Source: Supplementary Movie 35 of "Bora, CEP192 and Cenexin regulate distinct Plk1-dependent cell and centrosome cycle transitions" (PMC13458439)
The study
The authors deplete or inhibit proteins thought to activate Plk1, including the kinase Aurora A, in non-transformed human hTERT-RPE1 cells, and follow the cell cycle and the centrosomes by live imaging, activity sensors and staining.

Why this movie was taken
It is one of two paired recordings of cells synchronised in G1 with the Cdk4/6 inhibitor palbociclib and then released, one with tagged Aurora A and one with tagged Plk1. From the order of the text this should be the Plk1 movie, but its own legend was not available. Green: Plk1-EGFP tagged at its own gene (if it is the other movie, Aurora-A-mVenus). Red: mScarlet3-PACT, a centrosome marker. Blue is not explained; it is probably a DNA dye. Single panel. The clock appears to be hours:minutes, 03:00 to 15:10, with 74 frames about 10 min apart; its zero is probably the release, but this is not stated. Scale bar probably 5 µm, as in the figure. Brightness, contrast and gamma were adjusted in the matching figure.

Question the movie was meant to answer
Is the green-tagged kinase seen at the red-marked centrosomes during the recording, and if so, when?

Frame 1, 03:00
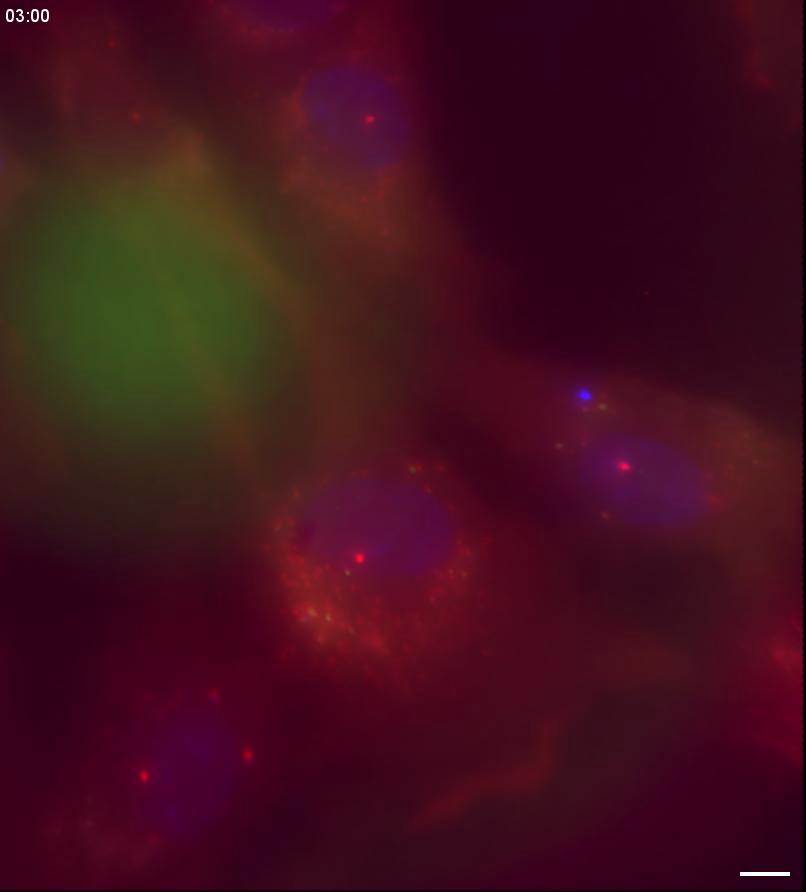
These RPE1 cells are preparing to re-enter the division cycle, and most show no tagged kinase, presumed to be Plk1, at their centrosomes. The PACT marker labels the centrosome, a centriole pair wrapped in pericentriolar material that organises microtubules. From other work, Plk1 is destroyed at mitotic exit and kept low in G1 by APC/C-Cdh1, then builds up through S and G2. Its polo-box domain docks it on centrosomes and later kinetochores, and Aurora A with its cofactor Bora activates it by phosphorylating T210. Active Plk1 helps centrosomes recruit material for the spindle. The recording asks when the kinase joins them after Cdk4/6 inhibition is lifted.

If the clock starts at release, 3 h should still be G1. The in-focus cells fit: their nuclei are smooth ovals with uncondensed chromatin, and their PACT foci carry no matching kinase signal. The lower-left cell has two main foci on opposite sides of its nucleus and a fainter third, so PACT spot number alone does not give its stage. Perinuclear puncta, separate from the centrosomes in the central cell, are probably vesicles or autofluorescent lysosomes. The broad kinase glow nearby is out of focus, probably a rounded cell above the layer, perhaps mitotic and unsynchronised; its centrosomes cannot be judged.

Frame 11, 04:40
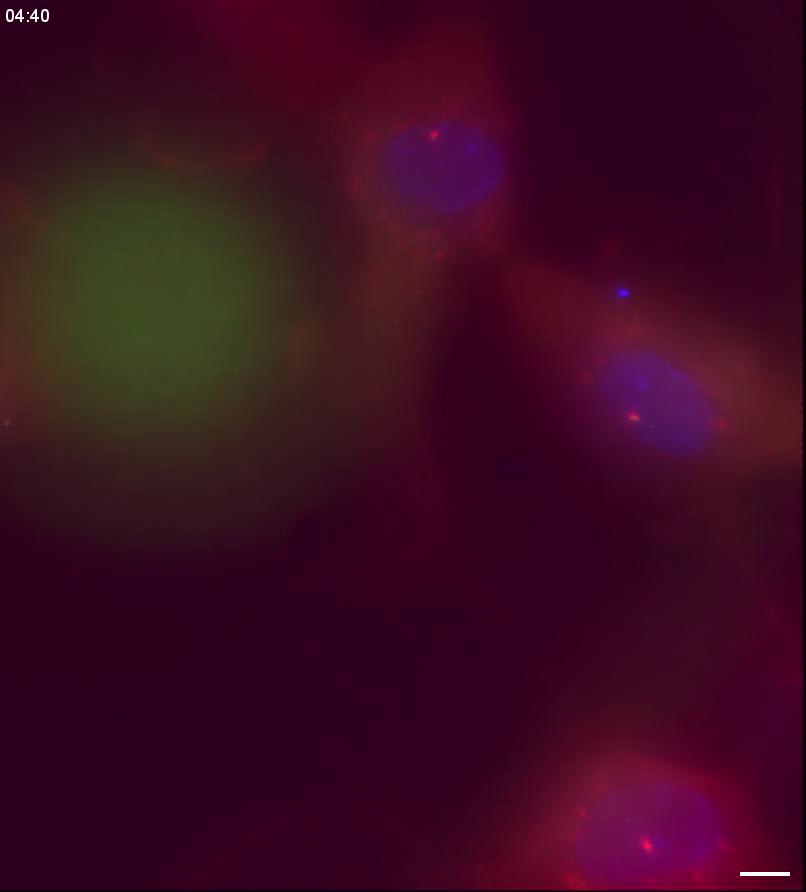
One cell begins to load the kinase, presumed to be Plk1, onto its centrosome while its neighbours do not. In the right-hand cell, kinase-channel signal at the single PACT focus climbs from near background at 03:00 to a weak but distinct spot by 04:20 to 04:40, although the PACT signal itself falls, so bleed-through from PACT does not explain the gain. The uppermost cell's focus stays near background, and the formerly central cell's shows at most a trace beside its perinuclear puncta. All three keep smooth oval nuclei. In other work Plk1 first reaches the centrosome in S phase (PMC4462105), so the right-hand cell may already have passed G1; no marker here shows it.

The formerly central cell travels about 40 µm to the lower edge in 100 min, if the scale bar is 5 µm, while the lower-left cell leaves the field. The centrosome shifts over and around the nucleus during this movement, probably as motors and actin flow reposition both; these shifts are not the pole separation of late G2.

The out-of-focus kinase-channel glow stays put throughout. RPE1 mitosis normally takes under an hour, so my earlier suggestion of a mitotic cell is weakened; an arrested cell or a dead, autofluorescent one is likelier.

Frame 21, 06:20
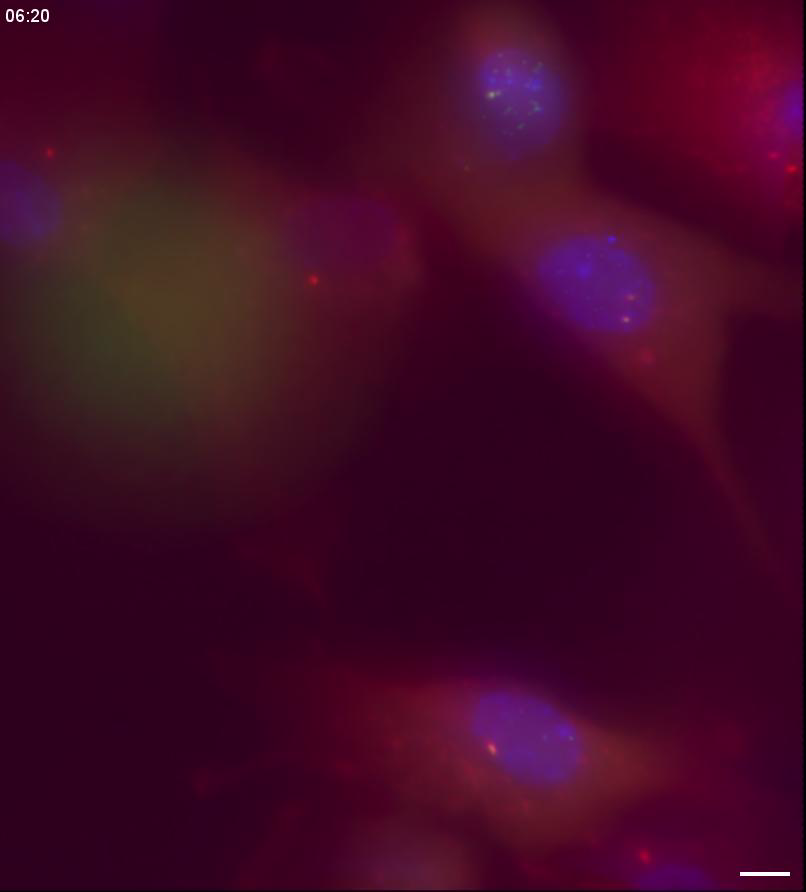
The kinase keeps joining centrosomes, cell by cell rather than all at once. The right-hand cell, weakly positive at 04:40, nearly doubles its signal at the PACT focus by 05:40. The cell that has crawled from the top toward the lower edge gains a clear spot only at about 05:20, roughly an hour after the other; by 06:20 faint kinase dots also appear in its nucleus. The right-hand cell's single PACT focus resolves into two, about 2 µm apart, perhaps as the linker between the centrosomes loosens; a turn of the pair could look similar.

A cell that entered from above by 05:50 is further along, with a kinase-positive centrosome and many nuclear dots. This pattern favours Plk1, which in other work reaches centrosomes in S phase and kinetochores in G2 (PMC4462105); Aurora A would not be expected on kinetochores there. The intact nuclei suggest S or G2, before mitosis. Cells beside the glow still have kinase-free foci, which argues against channel bleed-through.

G2 only 6 h after release would be early, so the clock may start later or these cells were ahead.

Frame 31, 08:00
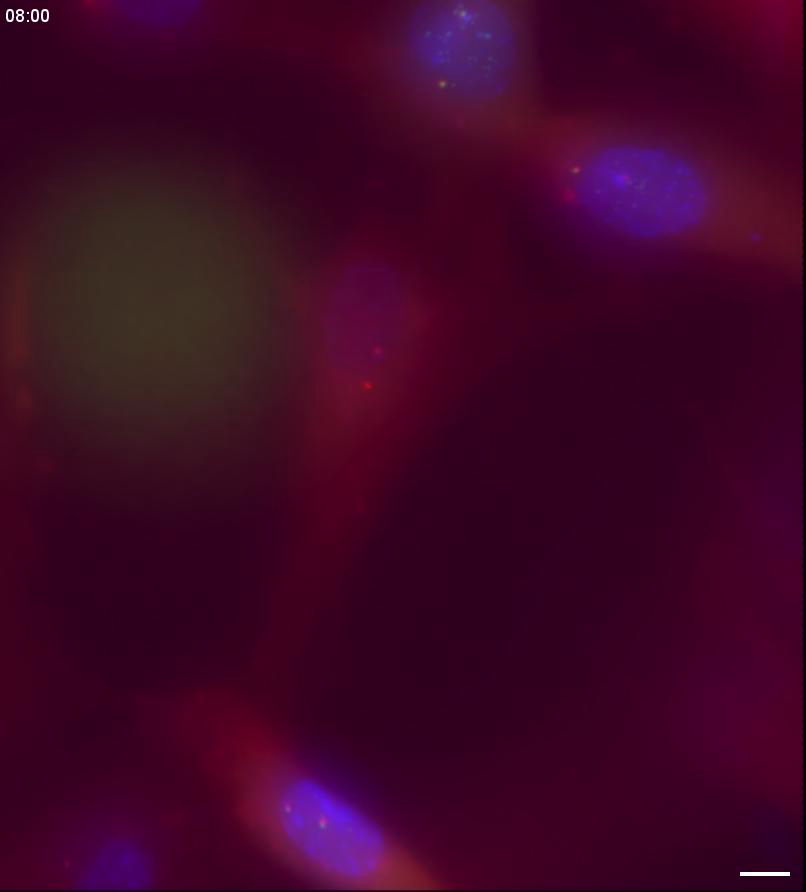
The kinase, taken as Plk1, is building up inside the nucleus of the cell to the right. This cell had kinase-positive centrosomes and at most a few faint nuclear dots at 06:20; fine dots show by 07:10 and are scattered through the nucleus by 08:00. That repeats the state of the cell above it, so centrosomal signal, already present here about two hours before the dots, probably precedes docking at nascent kinetochores in G2, the order reported in other work (PMC4462105). The upper cell has kept its dots for about two hours inside an intact nucleus, as expected for G2 rather than prophase. A second bright kinase focus there, about 7 µm from the first by 08:00, also carries PACT, unlike the other nuclear dots, so it is probably its other centrosome.

The right-hand cell's PACT foci nearly merge at 06:40, reach almost 7 µm apart by 07:30, then approach to under 4 µm, so they are loosely linked rather than steadily separating. The lower cell's kinase-positive focus also resolves into two. But so does that of the kinase-free cell beside the glow, so my earlier link between two foci and G2 is weak: centrioles can also wander apart in G1.

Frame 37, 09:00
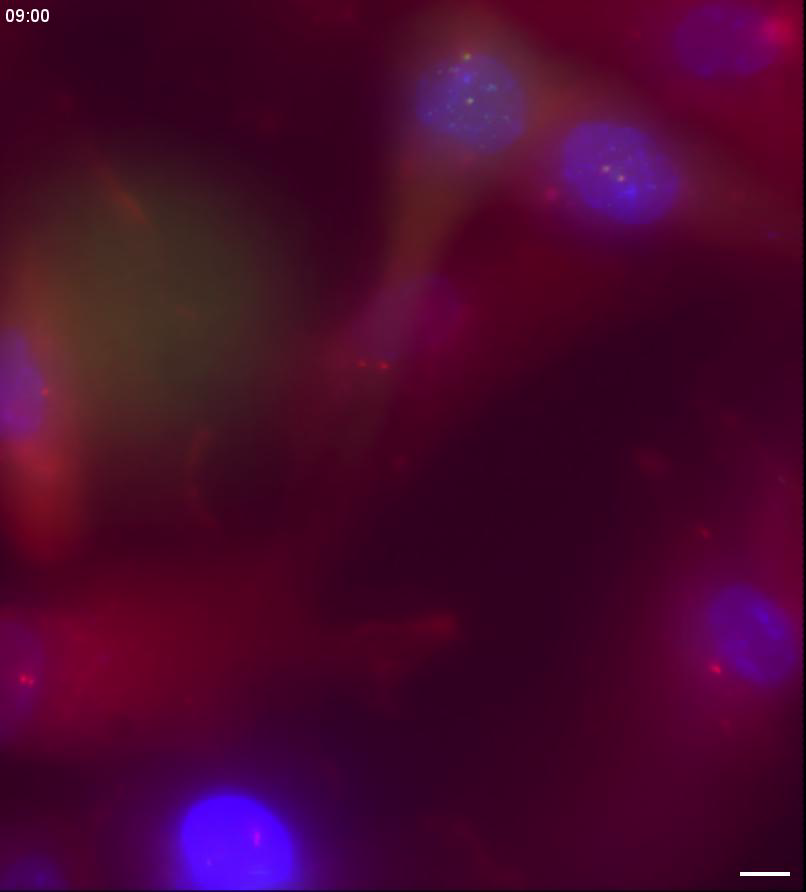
The two kinase-positive cells near the top appear to remain in G2, with the kinase, taken as Plk1, held at their centrosomes and on dots inside intact nuclei. The upper cell has now kept this pattern for about three hours, plausible for RPE1 G2, without visible chromosome condensation. Its neighbour's two kinase-positive foci swing as far as about 10 µm apart at 08:10 and return to about 2 µm by 09:00, so its centrosomes are still not committed to separation.

The lower cell changes most. Its presumed DNA signal, already rising at 08:00, climbs further by 08:20 as its nucleus goes from a pinched shape to a smooth oval. Its PACT focus keeps its kinase until 08:50; by 09:00 the kinase there and the diffuse cytoplasmic PACT and kinase signals have gone together, while the PACT focus remains. Mitotic rounding is possible, but the chromatin looks smooth and prophase should keep Plk1 at centrosomes. Dye entry followed by protein leakage through a failing membrane, perhaps cell death, fits better.

Newly arrived cells and the cell beside the glow have PACT foci without matching kinase, so recruitment still varies by cell.

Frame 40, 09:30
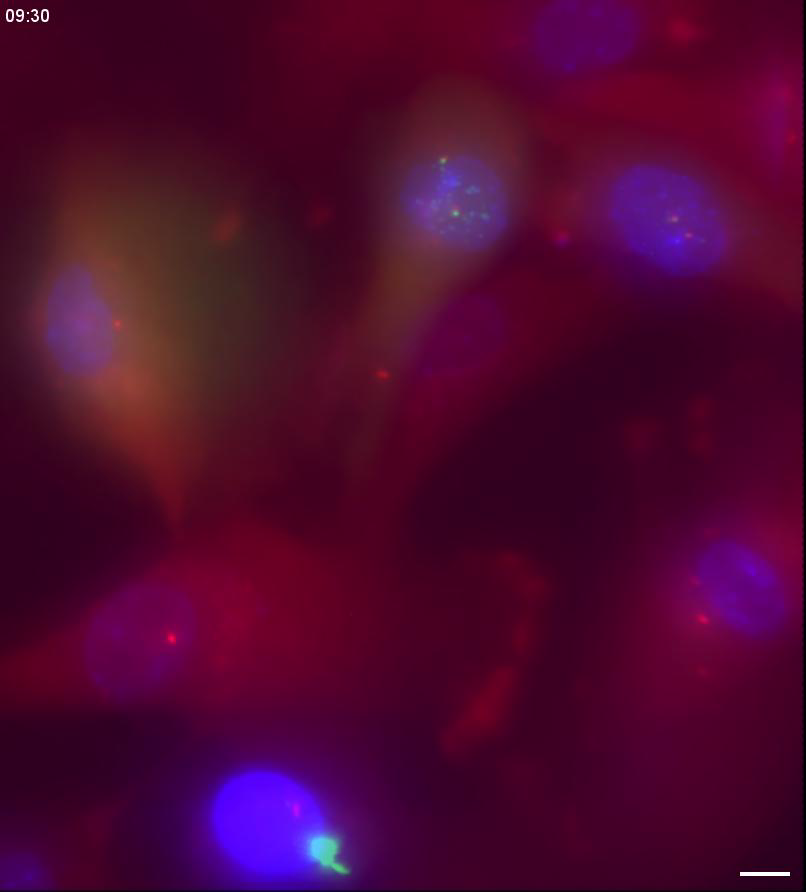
The uppermost cell appears to move further through G2: by 09:30 the kinase, taken as Plk1, stands out more strongly on its nuclear dots, while bright foci persist at its presumed centrosomes. More docking at maturing kinetochores would explain this. Its chromatin also looks slightly coarser, perhaps from early condensation, but a shift in focus could do the same. The nucleus keeps its outline, the cell keeps its long tail, and its two main foci, about 5 µm apart, have not moved to opposite sides, so prophase is not established. Its neighbour retains two weakly kinase-positive foci about 2 µm apart.

In the lower cell, a bright irregular mass appears at the nuclear edge from 09:10 and extends outward. It signals in the kinase and presumed DNA channels but has no matching PACT focus, so dye-stained or autofluorescent debris on a dying cell is likelier than centrosomal Plk1.

Two kinase-free cells bring their paired PACT foci together, showing that centrioles move apart and together without detectable kinase.

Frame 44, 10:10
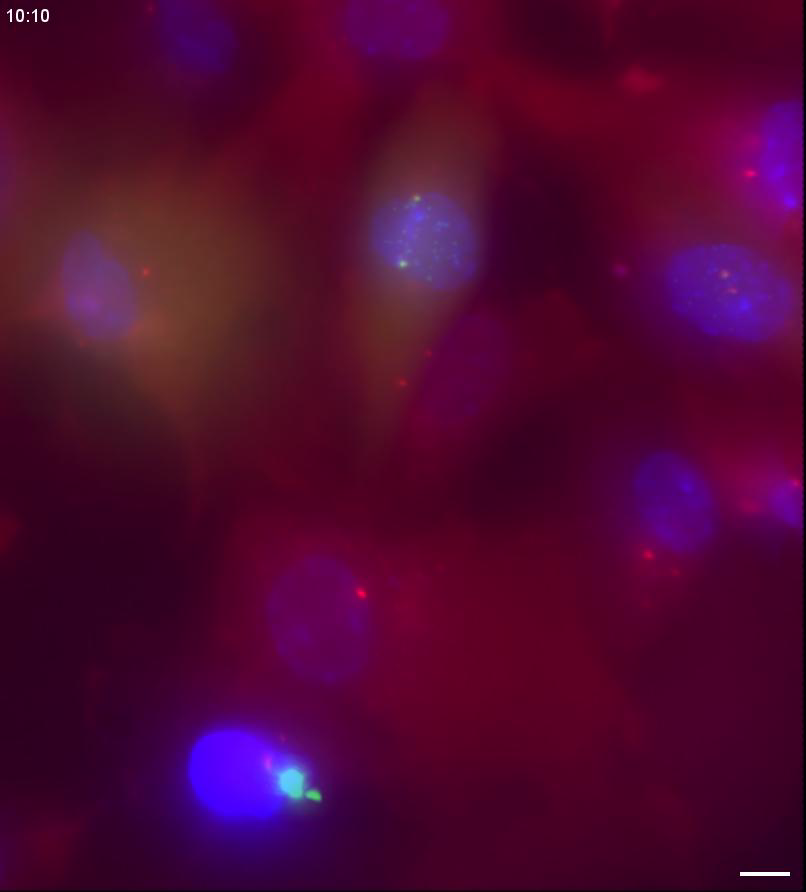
The uppermost cell still looks like G2, with the kinase, taken as Plk1, held at both presumed centrosomes and on many fine nuclear dots. Its two foci spread from about 5.5 to 7.5 µm by 09:50, then hold near 7 µm, and both now lie along the nuclear rim. Eg5-driven separation could be starting, but the foci were equally far apart at 08:00, and the cell keeps its smooth nucleus and tail. The nuclear dots look finer again, so their earlier strengthening probably owed partly to focus. Its neighbour keeps a weakly kinase-positive pair about 2 µm apart.

Near the dying cell, a kinase-free cell carries its nucleus about 18 µm in 40 min. Its single PACT focus slides from over the nucleus to its leading edge, so centrosome repositioning here accompanies migration without detectable kinase.

The dying cell's nucleus shrinks and stays intensely stained, supporting pyknosis over mitosis; its attached bright mass still lacks a matching PACT focus.

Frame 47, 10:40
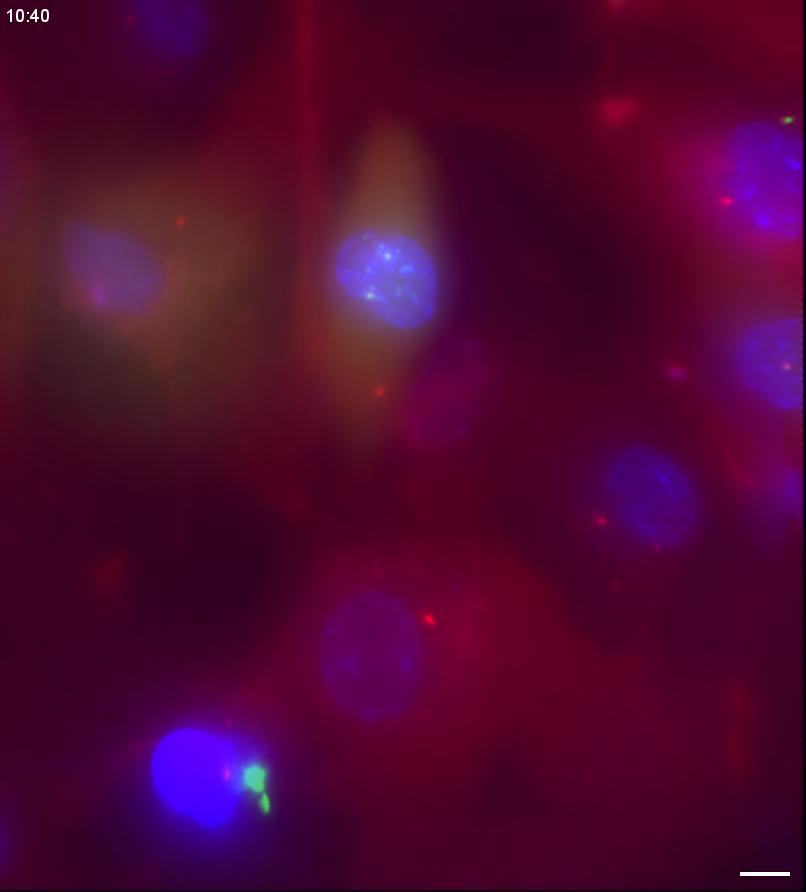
The uppermost cell is probably nearing mitotic entry. Its kinase, taken as Plk1, gathers into fewer, brighter nuclear clusters while the presumed DNA signal rises across an unchanged nuclear area. Its body narrows and brightens from 10:20 onward, as a retracting, thickening cell would. Early condensation and kinetochore loading would fit, but thickening or focus could contribute, and the nucleus remains a smooth oval.

Its two presumed centrosomes close steadily from about 7 to 4 µm, so my suggestion that Eg5 separation was starting is not supported, unless nuclear tilt shortens the projected distance. Its neighbour's kinase-positive pair spreads to about 3.5 µm before that cell reaches the edge.

A kinase-free cell below spreads its PACT foci from about 3 to 6 µm, again showing that spacing alone does not report kinase recruitment. The dying cell's nucleus stays intensely stained and bulges, while its attached mass persists without a matching PACT focus.

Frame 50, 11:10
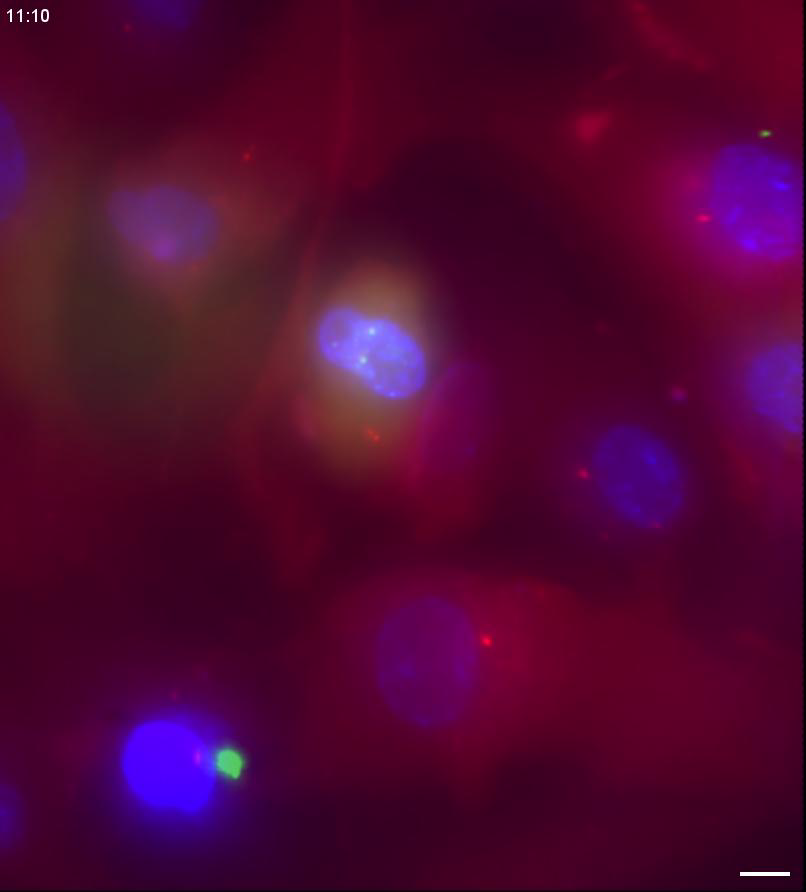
The uppermost cell is probably closer to mitosis: it retracts its upper end, its body shortens from about 35 to 22 µm, and its nucleus moves roughly 7 µm into the remaining cytoplasm. Its nucleus indents by 11:00 and stays bent at 11:10. Prophase microtubules and dynein can dent the envelope beside centrosomes, but crowding in a contracting cell or rear retraction during migration could do the same. Distinct condensed chromosomes are not visible, so prophase remains unproven.

The two brightest kinase foci, taken as Plk1, close to about 3 µm apart near the indentation. Both carry PACT, which the other nuclear dots lack, so they are probably its centrosomes still holding kinase, and they are not moving apart for a spindle. A separate kinase-free PACT focus in the cytoplasm below resolves into two at 11:00, then nearly merges. It belonged to the kinase-free cell beside the glow long before this cell arrived, so it is probably that overlapping neighbour's centrosome.

Kinase-free cells keep PACT foci without matching signal, while the dying cell's attached mass compacts.

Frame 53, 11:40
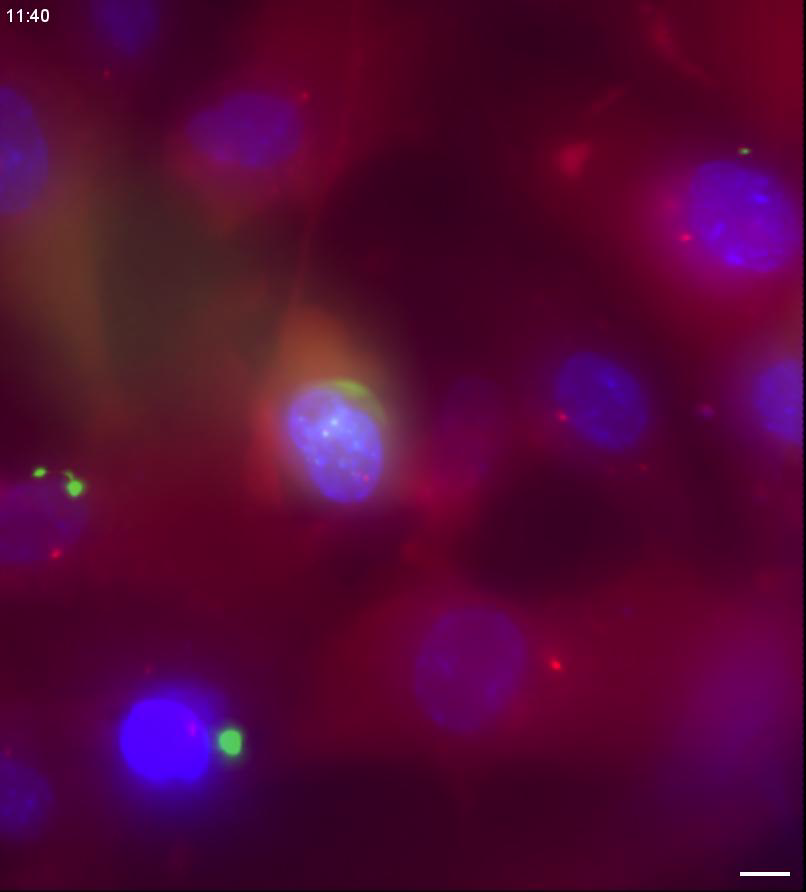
The uppermost cell remains in interphase, probably G2: its nucleus moves roughly 10 µm and its indentation relaxes by 11:40, leaving a smooth oval with kinase-positive dots, taken as Plk1, and no distinct chromosomes. That favours deformation by migration or cell contraction over prophase denting.

Its two brightest kinase foci stay with the nucleus and still carry PACT, while the other dots do not, so the kinase remains at its centrosomes. They approach from nearly 4 µm at 11:20 to about 1.5 µm at 11:40, the opposite of spindle-pole separation, although tilt could shorten the distance. The neighbour's kinase-free PACT pair reaches the rim of this nucleus at 11:30 and overlies it at 11:40 as the cells overlap, so in the same spot one centrosome pair has kinase and the other none. That is strong evidence against channel bleed-through.

A kinase-channel arc brightens along one side of the nucleus, perhaps a thick cell edge or fold; its one-sidedness argues against general nuclear-envelope recruitment. An arriving cell carries bright kinase-channel bodies across its nucleus from its PACT focus, probably autofluorescent debris rather than centrosomal kinase.

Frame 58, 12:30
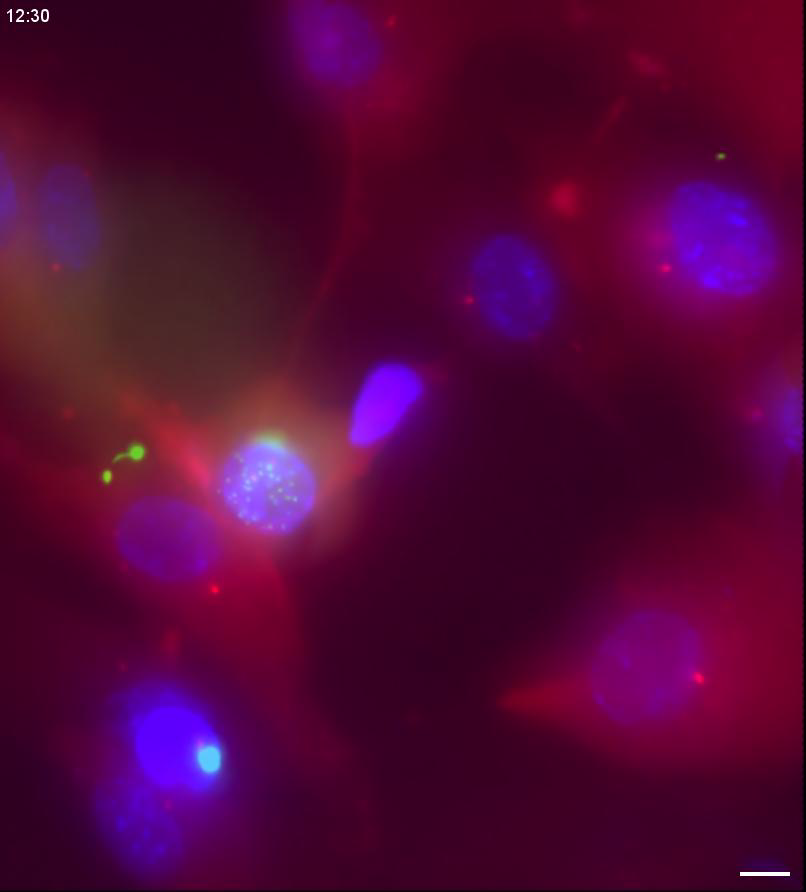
The kinase-positive cell probably advances through late G2, loading more kinase, taken as Plk1, onto nascent kinetochores. About ten uneven nuclear dots at 11:40 give way to nearly thirty, clearest from 12:10 to 12:30, while the nucleus turns and then rounds up, most obviously in the last ten minutes. The gradual gain supports real docking, though a shift in focus could add to it. No separate chromosomes are visible, so prophase is still unproven. Its two centrosomal foci, about 2 µm apart, still combine kinase and PACT at 12:10; after that the crowd of dots hides them, so centrosomal kinase cannot be judged at 12:30. The one-sided cap thickens at 11:50, then shrinks.

Beside it, the kinase-free neighbour's nucleus stains more strongly from about 12:00, then abruptly becomes small, smooth and intense between 12:20 and 12:30, probably pyknosis, though sudden contraction is possible. The bright threaded bodies swing away from their neighbour's PACT focus, supporting debris. Migrating kinase-free cells still show PACT foci without matching kinase.

